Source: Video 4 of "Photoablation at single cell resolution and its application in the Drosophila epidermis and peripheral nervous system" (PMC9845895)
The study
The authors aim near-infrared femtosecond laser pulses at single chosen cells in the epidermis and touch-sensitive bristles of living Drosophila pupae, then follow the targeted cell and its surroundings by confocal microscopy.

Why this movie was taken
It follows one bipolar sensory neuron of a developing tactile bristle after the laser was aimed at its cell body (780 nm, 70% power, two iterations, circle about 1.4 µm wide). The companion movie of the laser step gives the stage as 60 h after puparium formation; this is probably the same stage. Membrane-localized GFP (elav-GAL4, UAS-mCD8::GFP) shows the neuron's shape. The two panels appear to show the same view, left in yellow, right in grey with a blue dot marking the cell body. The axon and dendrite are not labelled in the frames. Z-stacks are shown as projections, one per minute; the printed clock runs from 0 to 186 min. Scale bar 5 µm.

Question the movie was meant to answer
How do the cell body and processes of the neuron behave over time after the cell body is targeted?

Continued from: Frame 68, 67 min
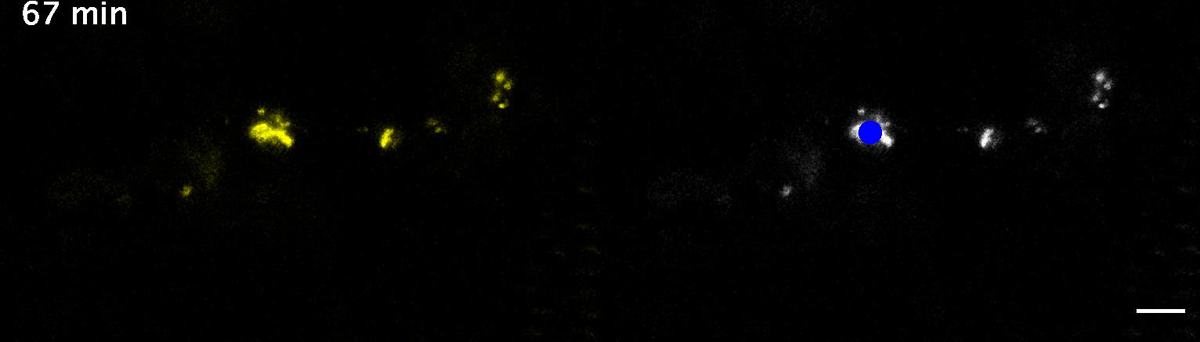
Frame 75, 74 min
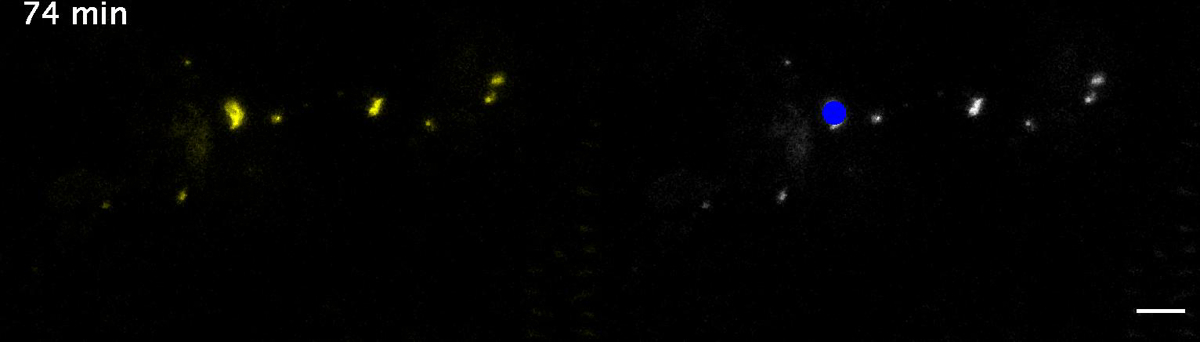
The dying soma is collapsing into a small, dense remnant and leaving another membrane bead behind. Through 70 min it remains a lobed mass about 4 µm wide, but by 73 min it is a compact body roughly 2-3 µm long with a bead on its dendrite side. The breadth at 72 min may be exaggerated by motion, since the shed fragment and dendrite also look doubled. The bead, about 4.5 µm from the soma by 74 min, may have pinched off or may still hang on a thin tether, as at 61-66 min; faint specks between it and the fragment suggest a thin string of material.

The fragment follows the soma about 3 µm toward the axon until 69 min, then backs away, widening their gap from 11 to nearly 15 µm. From 73 to 74 min they still step sideways together while the dendrite and lower axon bend stay put. Loose coupling or locally deforming tissue fits better than a rigid link.

From about 71 min the soma lies against the granular dim body beside the axon, and it stays there to 74 min. That contact would suit a phagocyte, but uptake is not resolved. A distal axon bead reappears, so the earlier fading was partly focus.

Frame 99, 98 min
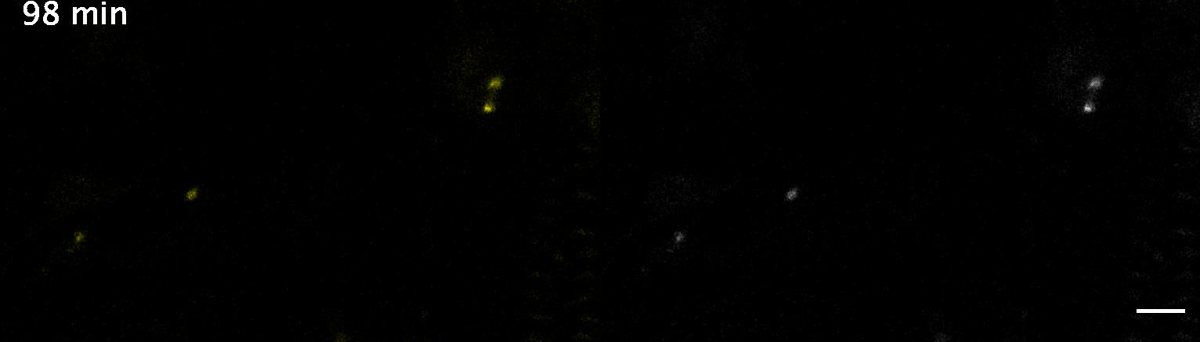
The neuron loses its soma as a detectable structure while remnants of both processes outlast it. The soma moves about 4 µm by 78 min, then turns back toward the axon bend, staying against the granular dim body throughout. Its mCD8::GFP falls from 82 min, halves between 87 and 89 min, is a faint smudge at 90 min and is gone by 91 min; the dim body disappears over the same minutes. The shed fragment, lower-bend bead and dendrite stay bright, arguing against bleaching. A cell carrying the soma out of depth fits this joint disappearance well; breakdown or engulfment with acid quenching remains possible.

The bead shed at 74 min is probably picked up: at 75 min a similar bead lies beside the fragment, about 7 µm away, and they keep close company afterwards. The fragment separates from the soma, their gap reaching 29 µm by 86 min, which weakens the elastic-tether idea.

After lingering near the dendrite, the fragment travels about 15 µm in four minutes and has largely left the field by 98 min. A dim body about 5 µm across appears in front of it and moves with it, so the fragment trails like cargo behind a motile cell, probably a hemocyte, though no marker identifies it.

The dendrite keeps two anchored beads and the lower axon bend persists, so debris clearance is uneven.

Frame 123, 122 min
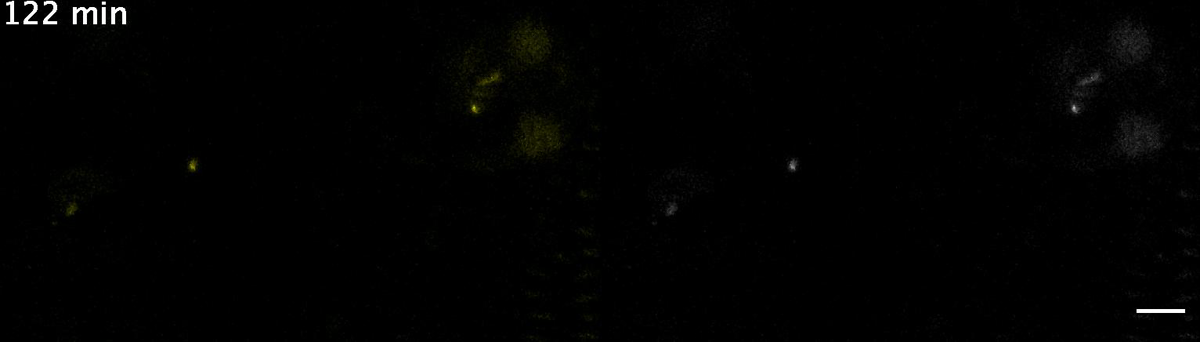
The neuron shows no sign of recovering its soma; what remains are isolated dendrite and axon remnants that still hold mCD8::GFP. The dendrite no longer shortens: its inner bead sits slightly farther from the tip (about 3.5 µm, previously 3 µm), and the tip bead becomes an oblique bar by 110 min. A faint bridge between them suggests a thin membrane link. Its speckling at 105-106 min is probably motion, as the axon bend also looks doubled.

The lower-bend bead shifts about 2 µm between 114 and 118 min while the distal bead wanders independently, so these axon remnants are probably uncoupled or carried by local tissue movement.

Dim, filled bodies about 5 µm across appear near the dendrite from 108 min; by 122 min the nearer lies some 6 µm from its 118 min position, if it is the same body. They could be motile hemocytes, with autofluorescence or ingested GFP, but neither visibly touches the dendrite. The granular body beside the axon, which vanished with the soma, does not return, while the outlined neighbour keeps its place. That is consistent with a cell having taken the soma away, without proving it.

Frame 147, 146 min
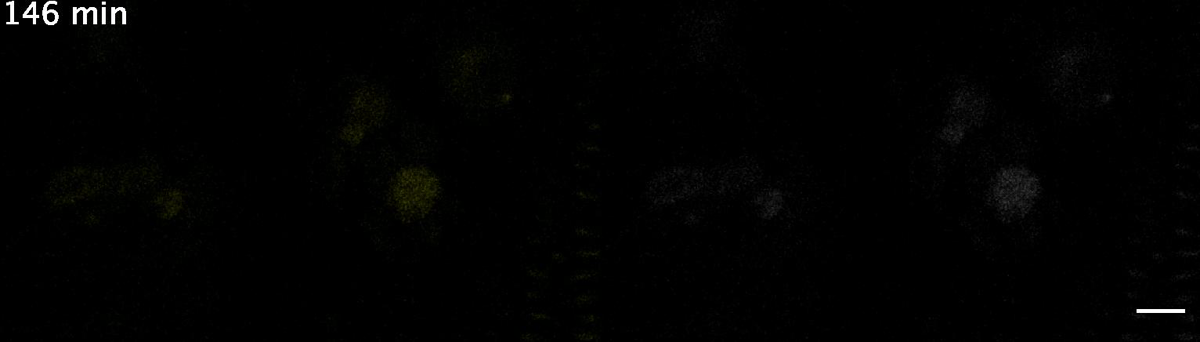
The neuron's last process remnants are being lost: the dendrite collapses and fades, while the axon-bend bead disappears inside a newly arrived granular body. At 125-126 min a dim, filled body about 5 µm across overlaps the dendrite tip, then moves off. Within the next two to three minutes the formerly anchored tip draws in about 4 µm to the inner bead, leaving a speckled cluster. The timing suggests that contact helped detach or pull the tip, although loss of internal support could coincide. So the stability at 122 min was only a pause. The cluster stays bright until about 138 min, then fades to a faint speck by 146 min with no rounded body touching it; a dim body that has surrounded the dendrite tip since the start, perhaps a bristle support cell, lies next to it.

On the axon side, a granular body roughly 10 µm across arrives between 132 and 133 min and surrounds the lower-bend bead. The bead keeps its mCD8::GFP until then, loses more than half by 138 min and cannot be separated from the haze after about 140 min. The dendrite holds its signal over those minutes, arguing against uniform bleaching. Engulfment with acid quenching of GFP is the likeliest reading, although displacement out of depth could look similar.

The rounded bodies keep rearranging, and one shifts nearly 4 µm from 142 to 146 min. Hemocytes would behave this way, but the frames establish neither their identity nor uptake.

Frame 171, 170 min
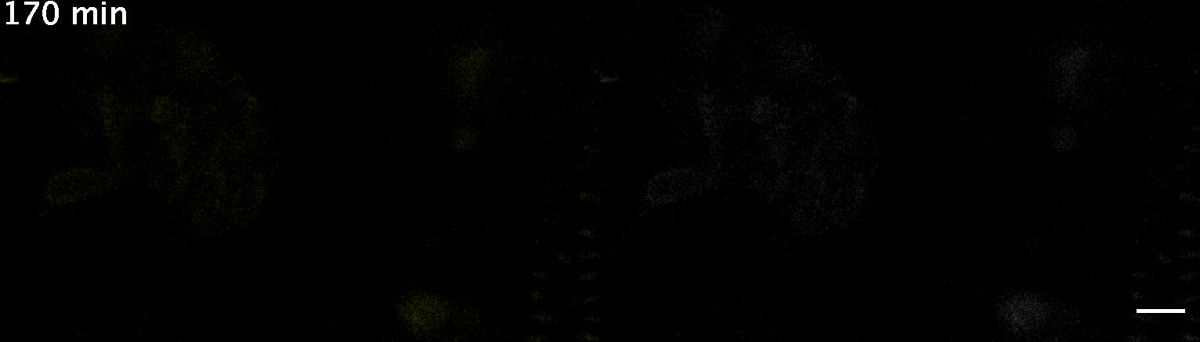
No process of the neuron that can be assigned with confidence remains; what still shows is mostly surrounding cells on the move. The dendrite's last speck is gone by 150 min and does not return. The dim body a few micrometres away is the one that has sat around the dendrite tip since the start, so it is more likely a resident bristle cell, such as a sheath or socket cell, than a newly arrived phagocyte; the bristle's support cells do enclose the dendrite (PMC10104782). Uptake by it is possible but unseen.

By 150 min, if they are the same bodies, the rounded body and a lobed one have moved about 11-12 µm away from the dendrite, then slow at the field's edge. They travel the same way, but the space between them narrows from about 9 to 5 µm by 154 min and then widens again, while the neighbour and the body at the dendrite site stay put. Two migrating cells fit at least as well as carriage by haemolymph, and a shift of the whole tissue does not fit.

Where the bodies gathered on the axon side, a broad, mottled body roughly 12 by 16 µm becomes visible by 162 min and persists. It is too large for neuronal debris and may be a fat-body cell, a type that moves actively in pupae (PMC6113741), or tissue entering the imaged depth. Beside it, the hollow outline about 5 µm long, with a faint tail by 170 min, is the dim neighbour present since 0 min, so damage did not destroy it.

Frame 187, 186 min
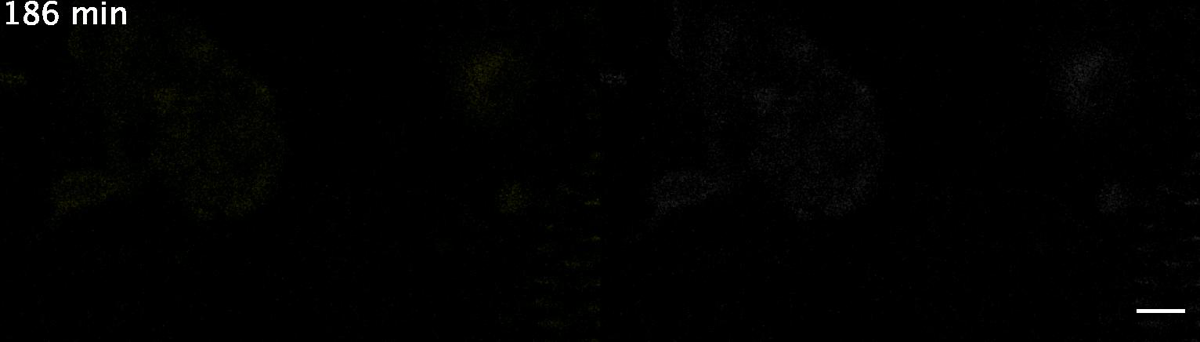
The targeted neuron does not reappear: no soma, dendrite or axon remnant that I can assign to it returns before the movie ends. The soma went first, by 91 min, and the processes broke up and faded over the following hour. This fits injury-driven death with delayed loss of the processes, although how the debris was cleared is not directly shown.

A small body about 3 µm across leaves the larger, nearly stationary body at the former dendrite site, travels at roughly 1 µm/min until about 181 min, then doubles back. Such an independent, turning path is easier to explain by a motile hemocyte, or debris carried by one, than by flow, but it is unidentified. Another rounded body disappears at the field's edge by 181 min.

The broad mottled body and the neighbour's hollow outline hold their places, so the tissue around the lost neuron is not collapsing wholesale. A thin filament beyond them lengthens to 6-7 µm by 173 min, then shortens, perhaps a neighbour's neurite shifting through the imaged depth rather than regrowth.

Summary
A tactile-bristle neuron depends on its soma to supply a dendrite anchored at the bristle and an axon running centrally; here that supply centre was injured. The companion laser movie shows what appears to be the same cell smooth and continuous before the pulse, then with a dark spot in the soma and punctate processes ten seconds later. mCD8::GFP still shows a bipolar but already beaded cell at 0 min. By 6 min the soma has contracted and the beads have spread apart. The soma rim is briefly lost at 9 min, probably mostly through depth, a membrane fragment appears by 12 min, and a ring about 3 µm across remains at 23 min, when a gap opens in the proximal axon. From then to 74 min the soma remnant and fragment shuttle back and forth, shedding smaller beads, while the dendrite tip stays anchored. The dendrite shortens from about 55 min, and the bead at the axon's first bend fades out by about 65 min. The soma, lying against a granular dim body, fades from about 82 min and both are gone by 91 min, while the fragment leaves the field behind a moving dim body. The lower-bend axon bead disappears within another granular body by about 140 min, and the last dendrite speck by 150 min. The dim neighbour seen at 0 min stays in the same place to 186 min, suggesting that the damage was selective.

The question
The movie answers this largely. It shows the order of change: processes bead within seconds of the pulse (companion movie), the soma collapses (4-23 min), the proximal axon loses visible continuity (23 min), and the dendrite shortens (55-56 min). The soma disappears by 91 min, before the lower axon bend (about 140 min) and dendrite (150 min). Nothing assignable to the neuron returns by 186 min, so death is the best reading, and the before-and-after pair ties the first damage to the laser. The frames do not establish the mode of death or whether debris was degraded, engulfed or carried out of depth, because there is no viability or phagocyte marker. The neighbour is only a partial control: it survives, but its own signal drops about threefold by 96 min and partly recovers, so slow fading alone cannot be read as loss.

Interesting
First, dim, cell-sized bodies keep turning up where debris moves or vanishes: beside the fragment at 12-23 min, against the soma until both vanish by 91 min, ahead of the departing fragment at 87-91 min, and around the axon bead from 133 min. Pupal hemocytes take up necrotic debris (PMC6101747), so they may be dismantling this neuron piece by piece. Confidence is moderate for transport, low for the cells' identity. A hemocyte marker, with hemocyte ablation, would test this.

Second, the processes go from smooth to punctate within ten seconds of a pulse aimed at the soma, and the proximal axon loses visible continuity by 23 min, whereas severed axons usually take up to a day to start degenerating (PMC11724096). Acute calcium entry, osmotic swelling or mechanical strain is more likely than the Wallerian programme. Confidence is high in the timing, low in the cause. GCaMP imaging, and dSarm loss or Wlds expression, would help.

Third, the dendrite and lower axon bend outlast the soma by roughly 50 min, and each is lost after a dim body reaches it: the dendrite tip collapses within three minutes of an overlap at 125-126 min, and the axon bead fades once surrounded. Access by phagocytes may set when each remnant is cleared, with support cells shielding the dendrite. Confidence is low to moderate. Labelled support cells, draper mutants and a pH-resistant membrane tag could separate detachment, engulfment and GFP quenching.

